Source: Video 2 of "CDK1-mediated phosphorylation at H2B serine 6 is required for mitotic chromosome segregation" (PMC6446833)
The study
The authors examine a phosphorylation site on the tail of histone H2B, serine 6 (H2B S6ph), asking when and where it occurs, which enzymes add and remove it, and what it does in dividing cells.

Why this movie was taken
To probe the mark itself without inhibiting kinases that have many other substrates, they microinjected antibodies specific for H2B S6ph (2 mg/ml in the needle) into living LLC-PK pig kidney cells in prophase. This movie shows one injected cell; a companion movie shows a cell injected with non-specific rabbit IgG as control. It is a single greyscale panel, apparently phase contrast, with no fluorescent marker visible. Imaging was at 37°C with a 100× oil objective, every 170 ms during injection and then at 1 min intervals, so the time between frames is not constant. The printed clock is hours:minutes:seconds, running from 00:00:04 to 00:49:28. No scale bar is visible.

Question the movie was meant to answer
Does a cell injected in prophase with antibody against H2B S6ph go through division normally, and if not, what differs and at which stage?

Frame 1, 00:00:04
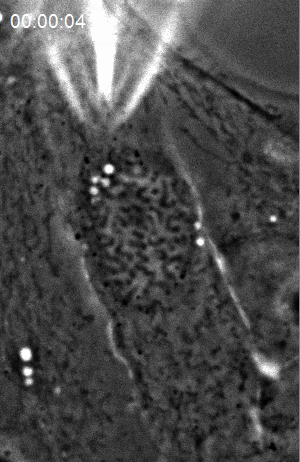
The cell is in prophase: its duplicated chromosomes are condensing inside a nucleus that still seems to be enclosed. The chromatin, unlabelled but visible in phase contrast because it is dense, forms short, winding threads throughout an oval nucleus, with no obvious nucleolus left, which suggests late prophase. The threads keep to a compact territory with granular cytoplasm outside it, though the envelope itself is not resolved. The cell is still flat and elongated, bordered by its epithelial neighbours; the refractile spheres beside the nucleus are probably lipid droplets or vesicles.

Normally, Cdk1 and other mitotic kinases drive condensation and envelope breakdown. Spindle microtubules then capture kinetochores, the checkpoint delays anaphase until attachment is complete, and separase cuts cohesin so the sister chromatids part before cytokinesis. Histone tail phosphorylation can control which proteins bind chromatin during these steps. Antibody against H2B S6ph should mask that mark, or block its readers or phosphatase, while leaving the kinases active. IgG is too large to diffuse through nuclear pores, so a cytoplasmic dose would reach chromatin mainly after envelope breakdown.

The needle points at the cytoplasm near one end of the nucleus, but the frame does not show whether antibody has entered. This is effectively the starting state, with no mitotic defect visible.

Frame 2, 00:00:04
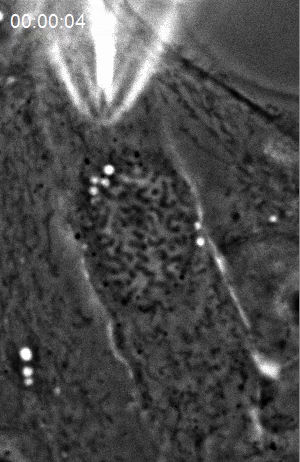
The cell has not visibly changed. It remains in prophase, and its condensing chromosomes keep the same winding arrangement in the nucleus, as expected over less than a second, since condensation and envelope breakdown take minutes.

What has advanced is the injection: the needle tip is now better defined just above the cytoplasm beyond one end of the nucleus, so it has probably been lowered toward the cell surface. The cytoplasm shows no clear surge of granules away from the tip, and neither the nucleus nor the refractile droplets beside it are pushed aside. A pulse of injected fluid would probably displace them, so delivery has either not begun or is too gentle to see; the antibody itself has no contrast here. The target is evidently the cytoplasm, leaving the nucleus unpunctured so far.

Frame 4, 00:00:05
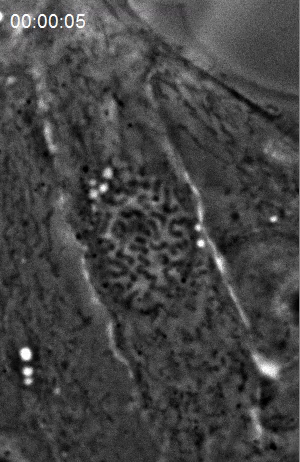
The cell has now very probably received its antibody and survived the puncture. As the needle tip came down into the cytoplasm, a pale plume spread from it toward the near end of the nucleus, and the adjacent droplets and the whole nucleus were pushed away from the tip, the nucleus's near end almost twice as far as its far end. The nucleus was therefore shoved and slightly compressed, as expected if a brief pulse of fluid and an indenting tip displaced the cytoplasm. The needle has since been withdrawn, leaving a faint pale streak along that path. The cell neither collapses nor blebs, so its plasma membrane has probably resealed; in other cells, calcium entering through a wound triggers vesicle fusion that patches it within seconds.

The chromosomes keep their winding prophase arrangement, so the nucleus was apparently not pierced. The threads look crisper, but condensation cannot advance that far in about a second; a small shift in focus or cell height is likelier. Most of the IgG should therefore still be cytoplasmic, awaiting envelope breakdown to reach H2B S6ph.

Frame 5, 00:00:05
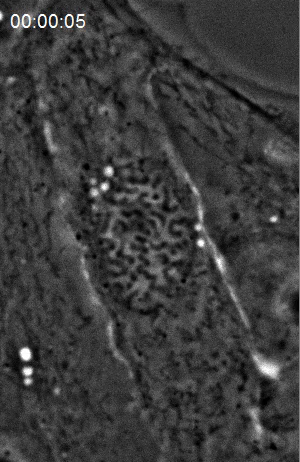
The cytoplasm is relaxing after the injection pulse, with no sign of lasting injury. The pale streak along the needle's path has largely faded, as expected if the injected fluid is mixing into the cytosol and the indented surface is recovering its height. The refractile droplets and the near end of the nucleus have edged back toward the injection site while the cell borders stayed put, so this is a local recoil, probably of an elastic cytoskeletal network that the fluid had pushed aside, and the nucleus is regaining its length.

The chromosome threads at the nearest end of the nucleus have become sharper, probably because that end is settling back into the focal plane; a fraction of a second is too short for real condensation. Their winding arrangement is otherwise unchanged, so the cell is still in prophase. The antibody is probably spreading through the cytoplasm, where an IgG should take seconds to tens of seconds to cross a cell this size, though this cannot be seen here.

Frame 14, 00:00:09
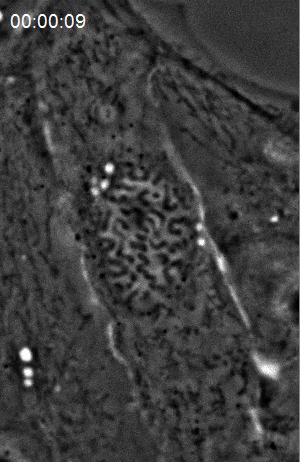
The cell has almost finished recovering mechanically from the injection and is still in prophase. The droplets and the near end of the nucleus keep creeping back toward the injection site, quickly at first and then ever more slowly, until little movement is left after about three seconds; the nucleus settles slightly short of where it lay before the injection. A recoil that slows in this way and stays incomplete fits a viscoelastic cytoplasm. The cell borders hold their outline and no swelling or blebbing follows, which strengthens the case that the membrane has resealed.

A small pale ring in the cytoplasm near the injection site has become clearer. It could be a vesicle or the healing puncture, but it could also be an existing organelle coming into focus as the cell settles.

Individual chromosome threads can be followed from start to end of the interval in the same loops, slightly sharper at the near end, so there is no measurable condensation or envelope breakdown. If the envelope is intact, most of the antibody should still be kept from the chromatin, so no effect of blocking H2B S6ph would be expected yet.

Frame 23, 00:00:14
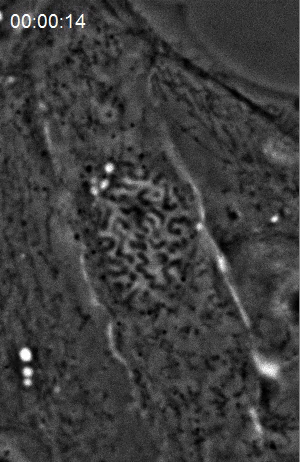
The injected cell remains in prophase, with its chromosomes in the same loops and its nucleus the same size. Five seconds is too short for visible condensation, and the unchanged chromatin territory gives no sign that the envelope has opened to admit antibody. The droplets near the injection site also stay put, so the mechanical recovery is complete.

The one clear event is at the border with the neighbouring cell beside the nucleus, where one of two refractile granules fades over about a second while its companion stays. The granule probably moved out of the focal plane, although a vesicle fusing with the membrane could look similar; its distance from the puncture gives no reason to link it to injury or to H2B S6ph. The small ring in the cytoplasm persists with a darker centre, which slightly favours a vesicle or other organelle over a closing puncture.

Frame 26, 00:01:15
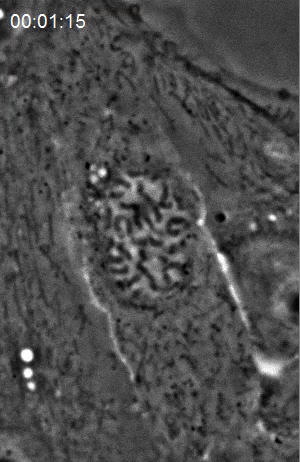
The cell is still in prophase one minute on, with its chromosomes now distinct as separate, smooth, dark rods and bends against a paler nucleoplasm. Continuing condensation, in which condensins compact each chromatid pair, probably contributes. However, neighbouring droplets and cell borders have also changed in sharpness, so the focus has probably moved deeper into the nucleus, and the gain cannot all be called compaction.

The nuclear envelope is probably still intact: cytoplasmic granules stay outside the oval chromatin territory, and recognisable chromosomes, such as the hooked one beside the cell border, keep their places rather than being pulled about by microtubules. Most of the antibody should therefore still be excluded, and prophase shows no obvious arrest or reversal. A diffuse grey patch among the chromosomes could be a remnant nucleolus, so my earlier note that none was evident may have been too firm. The small cytoplasmic ring is no longer visible, but the focus change leaves its identity unresolved.

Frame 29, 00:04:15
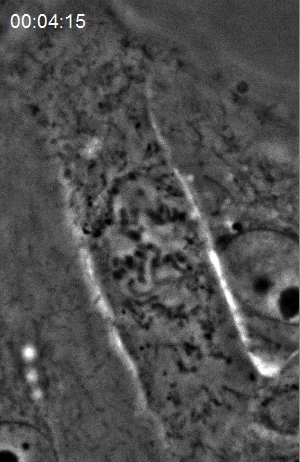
The cell has entered prometaphase, so the nuclear envelope has very probably broken down and the antibody can now reach H2B S6ph. Within a minute of the last note the chromosomes left their fixed places, many ending up around a paler centre. They then gathered into shifting clusters, and now form a row near one end of the former nucleus and a looser group in its middle. Condensation alone would not move whole chromosomes this far. Microtubules and their motors are probably capturing and carrying them, with pale, granule-poor zones between and beyond the groups marking the growing spindle, though no fibres are resolved.

The cell's edges have become brighter and straighter, consistent with early mitotic rounding, but a focus change also contributes, as it brings neighbouring nucleoli into view and hides some chromosomes.

Antibody has therefore not blocked mitotic entry or early chromosome movement. Uneven clusters are normal this early, so they are not yet evidence of a defect.

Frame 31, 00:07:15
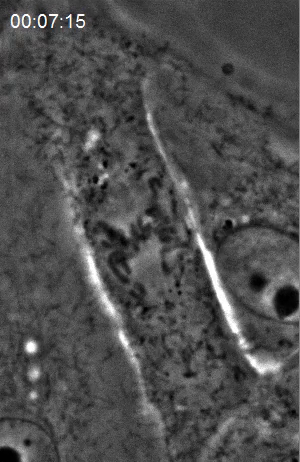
The cell is still in prometaphase and now seems to be building a bipolar spindle along its long axis. A minute into the interval the chromosomes still formed separate end and middle groups. By the end they had merged into an irregular band across the cell, with long arms trailing along both sides of a pale central zone. That zone and a second one beyond the band exclude granules, as dense microtubule arrays do, so they are probably the two half-spindles, with chromosomes gathering between them and around their edges. A focus change may exaggerate the regrouping.

Several chromosomes remain off the band toward either end, so congression is incomplete. This is ordinary about five minutes after the first chromosome movements, and gives no sign yet that masking H2B S6ph impairs capture or transport. The cell has narrowed slightly between its brightening borders, strengthening the case for mitotic rounding, while the droplets beside the former nucleus have shifted toward one end of the cell, probably displaced by the growing spindle.

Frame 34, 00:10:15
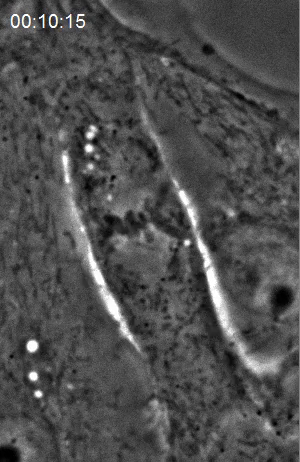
The cell has moved from scattered prometaphase toward a metaphase plate, with most chromosomes now in one band. Early in the interval, curved chromosomes still flanked one half-spindle and an apparently isolated one lay beyond them toward that pole. A minute later most had joined a narrow band across the cell, which then changed more slowly. Kinetochore motors and microtubule dynamics probably carry the chromosomes inward, while polar ejection forces push their arms toward the equator. The granule-free zones flanking the band support the earlier reading of a bipolar spindle along the cell's long axis.

The focus also shifted, sharpening the droplets and blurring a neighbour's nucleus, so the isolated chromosome may have left the focal plane rather than congressed. The band remains bent, with some dark material off it near one border, so alignment is not demonstrably complete.

Antibody against H2B S6ph, if bound, has not prevented spindle assembly or most congression. The sister chromatids have not separated, so anaphase remains untested.

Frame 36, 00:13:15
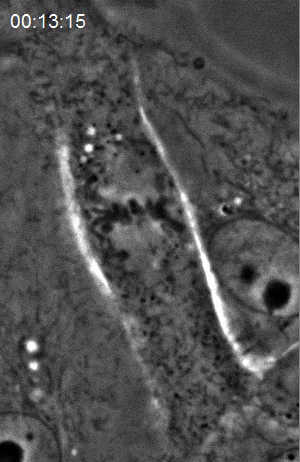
The cell is still aligning its chromosomes in late prometaphase, and its spindle is now clearly bipolar: the chromosomes cross the cell as a denser, straighter band between two granule-free half-spindles. A minute into the interval, several were still separate rods, with curved ones bordering the half-spindle farther from the droplets. Two minutes later the band is tighter, as expected if opposing kinetochore pulls are balancing near the equator. A refocus that sharpens the neighbour's nucleus may exaggerate this tightening.

Alignment still looks incomplete: a thick rod trails from one end of the band, and dark bodies lie off the other end, toward the same pole. These could be uncongressed chromosomes, long arms or granules. Any unattached kinetochore would keep the checkpoint active. Sister chromatids show no separation, and roughly eleven minutes after chromosome movement began, waiting is not itself a defect, so anaphase, where H2B S6ph masking might matter, remains untested.

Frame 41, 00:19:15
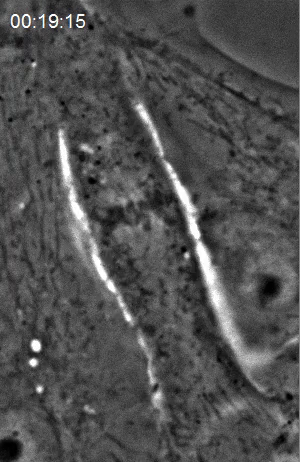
The cell has reached metaphase or very nearly so, and is holding its sister chromatids together on the plate. In the first two minutes the rod trailing from one end of the band and the dark bodies beyond the other end were largely drawn in, leaving a compact, jagged plate between two granule-free half-spindles. This favours late-congressing chromosomes or long arms over granules. The plate then persists while tilting slightly, and dark material at its end nearest the neighbour's nucleus extends toward the droplet-side pole. Kinetochore pulling probably keeps adjusting positions, so perfect alignment is not certain.

By the end the plate looks paler and broken, but the neighbour's nucleus has blurred while fibres, probably basal stress fibres, have sharpened. The focus has therefore dropped below the chromosomes, and this is not decondensation.

No two parting chromatid masses appear. About 17 minutes after chromosome movement began, that is unremarkable for these cells, so any effect of masking H2B S6ph on anaphase remains untested.

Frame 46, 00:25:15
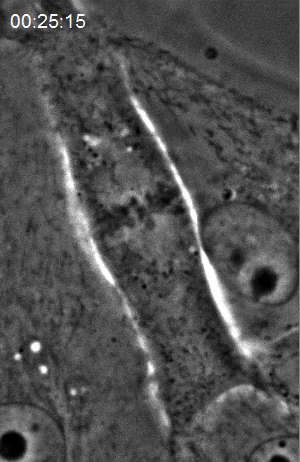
The cell is still in metaphase, with its sister chromatids held together on a plate between two granule-free half-spindles. With the focus back at chromosome level, a continuous, jagged plate reappears, confirming that its earlier pale, broken look was optical. For a few minutes it holds position, with short dark bars lying along the spindle axis, probably chromosome arms or chromatid pairs under opposing kinetochore pulls. A dark strand then appears at the end farthest from the neighbour's nucleus, reaching toward the droplet-side pole, and is largely gone two minutes later.

By the end the plate is more ragged and tilted, though the neighbour's nucleus stays sharp, so chromosomes have probably shifted. This could be oscillation, spindle tilting or the very start of separation, but two parting sets cannot be made out and there is no furrow.

About 23 minutes after chromosome movement began, the wait is not clearly abnormal: the companion cell injected with control IgG parted its sisters about 21 minutes after the same point. An active checkpoint could be holding back separase, but no arrest can be blamed on the antibody.

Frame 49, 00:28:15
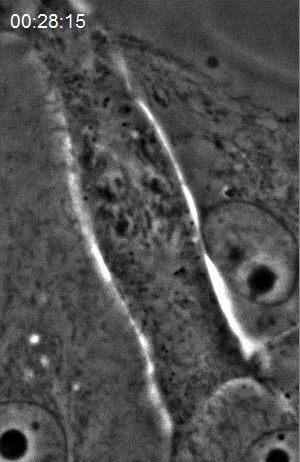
The cell has probably entered anaphase. A minute into the interval its chromosomes drew into one compact plate, so the raggedness in my last note was chromosome adjustment or tilt, not early separation. A minute later the plate had widened into two dark, uneven edges around a paler middle, as expected if separase has cut cohesin and the sister chromatids are starting to part, about 25 minutes after chromosome movement began.

The chromatin then becomes disordered: dark clumps and short strands lie over a broader stretch of the spindle, many elongated along its axis, instead of forming two clear sets with a clean gap. The IgG-injected companion cell already showed two recognisable sets one minute after its plate first widened, so this may be the kind of fault expected if masking H2B S6ph disturbs separation, with lagging or still-joined sisters. However, the neighbour's droplets have blurred, so the focus has shifted and this may be an oblique view of an ordinary early anaphase with trailing arms. No furrow is visible yet: the cell keeps its full metaphase width.

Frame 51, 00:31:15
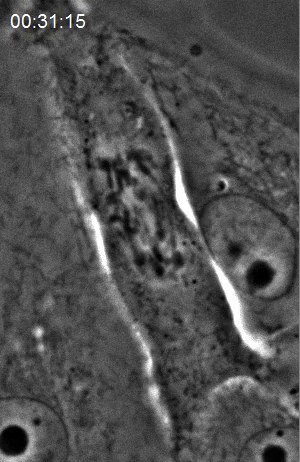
The cell is now clearly in anaphase, but its chromatids are separating untidily. A minute into the interval the disordered chromatin resolved into two ragged groups, joined by clumps and strands along the spindle axis. Two minutes later these groups lie over half as far apart again, one next to the neighbour's nucleus and the other toward the opposite pole. Separase has therefore probably cut most cohesin, and the spindle is moving the chromatids poleward by shortening kinetochore fibres and probably by elongating.

Dark rods and a curved body remain between the groups, mostly on the side away from the neighbour's nucleus, filling about a fifth of the central zone. Some are probably long trailing arms, but in the IgG-injected cell that zone was empty two minutes after separation began and stayed so, whereas here it is crowded after four. Lagging chromatids or bridges from incompletely resolved sisters are therefore likely, which fits a segregation defect from masking H2B S6ph.

The first furrowing is also starting: both borders thicken and move inward beside the midzone, narrowing the cell there by about 15%.

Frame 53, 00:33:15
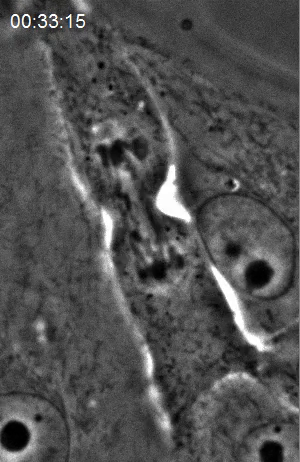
The cell is in late anaphase and its furrow is drawing in from both sides while chromatin still appears to lie between the separating sets. The two sets compact into dense, uneven clumps slightly farther apart, but a broken chain of dark bodies and strands, nearly as dark as the chromosomes, still runs between them along the spindle axis, mostly on the side away from the neighbour's nucleus. It occupies about a third of the central zone at first and a quarter by the end, against under 2% in the IgG-injected cell at the same delay after separation began. Long arms should mostly have been reeled in by now, so lagging chromatids or bridges are the better reading, though without a DNA label dense spindle material or granules could contribute.

Both borders have moved inward by similar amounts, leaving about 60% of the metaphase width; the broad bright cleft facing the neighbour's nucleus makes that side look more advanced than it is. Midzone signals probably activate RhoA and an actomyosin ring there. Furrowing began about as long after chromatid separation as in the IgG cell, so the antibody has not delayed it, and the furrow is closing on unresolved chromatin.

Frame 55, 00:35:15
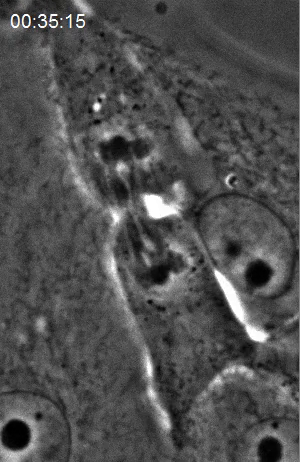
The cell is now well into cytokinesis, with the furrow closing on a midzone that still seems to contain chromatin. Both borders keep advancing, the one away from the neighbour's nucleus sharpening from a kink to a point, so the ring, already constricting from both sides, leaves only about a third of the metaphase width. The dark strands are gathered into this neck as it narrows. Thin pale fibres between them are probably antiparallel midzone microtubules bundled by the furrow.

The two chromatid sets barely move farther apart, so most poleward movement is over. Their separate arms merge into dense, lobed masses, as expected of late anaphase to telophase compaction. A dark oval body stays in place between the furrow and the set farther from the neighbour's nucleus, making a lagging chromatid more likely than a trailing arm. On the other side, dark strips as wide as chromosome arms run from the near set into the neck. The IgG-injected cell has no such body or strips as its furrow closes, so bridges are likelier than mere gaps between microtubule bundles.

The farther daughter's border has blurred and shifted outward, perhaps as it starts to respread. Cytokinesis is therefore proceeding despite apparently incomplete segregation.

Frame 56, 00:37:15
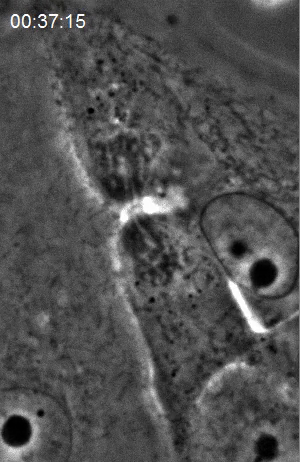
The cell has nearly finished furrow ingression, leaving its two daughters joined by, at most, a thin bridge. The two furrow edges have met near the middle of the former cell width, where their bright rims form a nearly continuous partition across the midzone. Abscission cannot be judged.

The dense chromatid masses have given way to mottled, streaked territories in both daughters. This is probably mainly telophase decondensation: in the IgG-injected cell the compact sets turned mottled over a similar two or three minutes, at a similar delay after chromatid separation began. The daughters' granules also look different, so a small focus shift or flattening may add to it.

A dark body now presses against each side of the furrow, with strands running toward it. The one in the farther daughter lies where the oval body was, and the strips in the other daughter continue those that ran from its chromatid set before. These are therefore probably lagging or bridging chromatin that the ring has closed upon and parted or pushed aside, although dense cytoplasm and midzone microtubules cannot be excluded. Antibody has not stopped ingression, and the furrow has not regressed.

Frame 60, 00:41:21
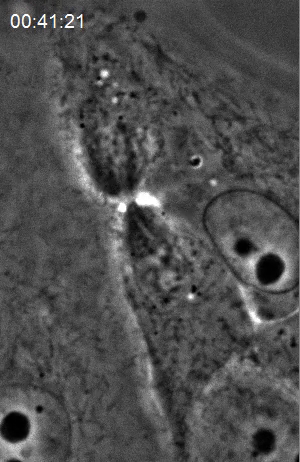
The cell has completed most of its ingression and is now two daughters joined by a narrow neck, probably the intercellular bridge. What I called a nearly continuous partition resolved within a minute into two bright furrow edges with a thin gap between them, less than a tenth of the original cell width, so closure was not total. The cleft beside the neighbour's nucleus shortened, mostly in the first two minutes, and the bright border under that nucleus later thinned. The daughters are probably flattening and respreading, which lowers their steep edges.

The dark material in both daughters stays tapered toward the neck and darkens further, with straight streaks converging on it that persist for four minutes. Bundled midzone microtubules compacting into a midbody could contribute, but the IgG-injected cell shows only faint streaks fanning from its neck, with no dense wedges, so chromatin caught at the cleavage site is the more likely main component. With the neighbour's nucleus consistently sharp, focus alone is a poor explanation. Neither daughter shows a smooth nuclear outline or nucleoli, which is not unusual this early. The antibody has not caused furrow regression, and abscission is not visible.

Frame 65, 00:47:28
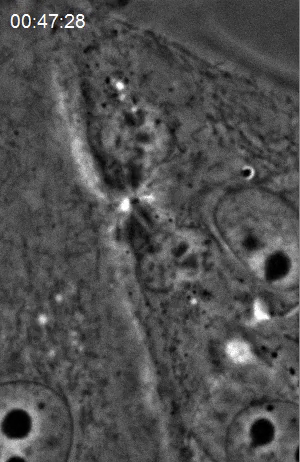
The two daughters are rebuilding interphase nuclei while still joined at a narrow neck. In the daughter beside the neighbour's nucleus, a pale territory with a darker centre emerges gradually over the first five minutes. By the end both daughters show roundish pale territories containing discrete dark bodies, probably decondensing chromatin with nascent nucleoli as rRNA transcription resumes. A focus change in the last minute, which reveals another neighbour's nuclear outline, accounts for much of the final sharpness. No complete envelope or obvious micronucleus can be made out, and the slightly uneven outlines are not diagnostic this early.

The dark, streaked wedges at the neck persist largely outside these territories and stay far darker than anything beside the neck of the IgG-injected cell at this stage. They occupy the places of the bodies and strands seen in anaphase, so they probably still contain chromatin left out of the main nuclei, though compacted midzone microtubules and dense cytoplasm may add to them. A small dark spot appears in the neck itself by the end, probably the midbody, which is similarly dark in the IgG cell. The furrow's bright edges shrink steadily, consistent with flattening daughters and a maturing bridge. The antibody has therefore not blocked nuclear reassembly or caused furrow regression; abscission is still not visible.

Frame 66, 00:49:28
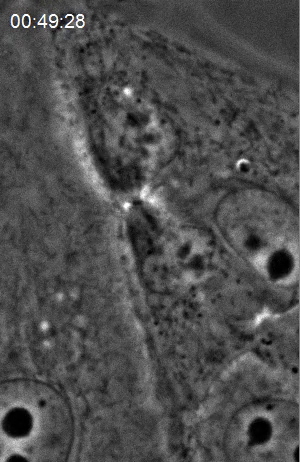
The daughters continue rebuilding their nuclei and flattening, still joined at the narrow neck. The paired dark bodies in the daughter beside the neighbour's nucleus stay in place and stand out a little more. Faint curved edges now partly bound both nuclear territories, consistent with nucleoli maturing inside re-forming envelopes, though neither outline is complete. The bright furrow edge fades further as the daughters probably respread. The small dark spot stays in the neck, as a midbody would. The dark wedges beside it are slightly paler, and the farther one blunter, but both remain, so chromatin stranded at the cleavage site is still the likeliest content; this could be decondensation or loss of midzone microtubules, and a fine bridge through the neck could escape phase contrast.

Overall, this injected cell completed congression, furrowing and most of nuclear reassembly on a schedule close to that of the IgG-injected cell, but abscission was not seen. The difference is in anaphase: chromatin-like material stayed between the sets, where the IgG cell's midzone was clear, and the furrow closed on it. This fits a role for H2B S6ph in sister separation, though one cell of each kind cannot establish it.

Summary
Mitosis depends on condensing chromosomes, capturing them on a spindle, releasing sister cohesion once they are attached, and then dividing the cytoplasm. The cell was injected in late prophase (about 00:00:05); its nucleus was pushed aside, recoiled over about three seconds and showed no lasting injury. Its chromosomes kept their places until 00:01:15, then were rearranged within about a minute. The nuclear envelope had therefore probably opened, giving the IgG access to chromatin. A bipolar spindle formed and gathered the chromosomes into a still incomplete band by 00:13:15 and a plate by about 00:15. After a metaphase of roughly 11 minutes, sister chromatids began parting near 00:27, presumably after separase cut cohesin. Separation was disordered, with chromatin-like bodies and strands between the sets from 00:28:15 on. A furrow, presumably actomyosin-driven, began by 00:31:15, drew in from both sides and closed on this material by about 00:37, leaving two daughters joined by a narrow neck with dark wedges beside it. By 00:49:28 both were rebuilding nuclei and flattening; abscission was not seen.

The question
The cell did not divide normally, and the difference lies in anaphase. Compared with the IgG-injected cell, early timing is similar: sisters part about 25 rather than 21 minutes after chromosomes first move, and furrowing starts 4 to 5 minutes later in both. In the IgG cell an empty gap separates the sets within about two minutes and stays clear until the furrow narrows it; here dark material nearly as dense as chromosomes fills a fifth to a third of the central zone from 00:29:15 to 00:33:15, and the furrow closes on it. Cytokinesis thus runs on time while segregation does not, which agrees with the authors' label for this movie, a medium-severity "CUT" phenotype. Lagging or bridging chromatids are the likely reading; without a DNA label, spindle material or focus could contribute. In other work H2B S6ph sits at the inner centromere until early anaphase, with SET as its reader (PMC11293436), so masked centromeres that release sisters poorly are a plausible guess. One cell of each kind cannot settle the cause, and antibody bulk on chromatin could also interfere.

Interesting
First, the furrow did not wait for the chromatin: both borders moved inward by similar amounts on the IgG cell's schedule (00:31:15 to 00:35:15). The timing is fairly certain; that ring assembly is uncoupled from chromatid clearance is an inference. Imaging labelled chromatin with myosin II in many injected cells would test it.

Second, dark streaked wedges persisted at the neck from 00:37:15, largely outside the re-forming nuclei, in the places of the anaphase strands. The IgG cell shows only faint streaks there, so trapped chromatin is likelier than midzone microtubules alone; confidence is moderate. Chromatin trapped in the bridge delays abscission in human cells (PMC4855533). Staining for tubulin, DNA, PICH and LAP2β, with longer filming, would show whether it is bridged, cut or pushed aside.

Third, the cell stayed elongated through mitosis, with its spindle along the long axis (00:13:15, 00:33:15). The IgG cell also stayed elongated yet separated its sisters cleanly, so limited rounding alone is an unlikely cause of the untidy anaphase. Injected and IgG cells on round and narrow micropatterns, with labelled kinetochores, could show whether shape worsens it.

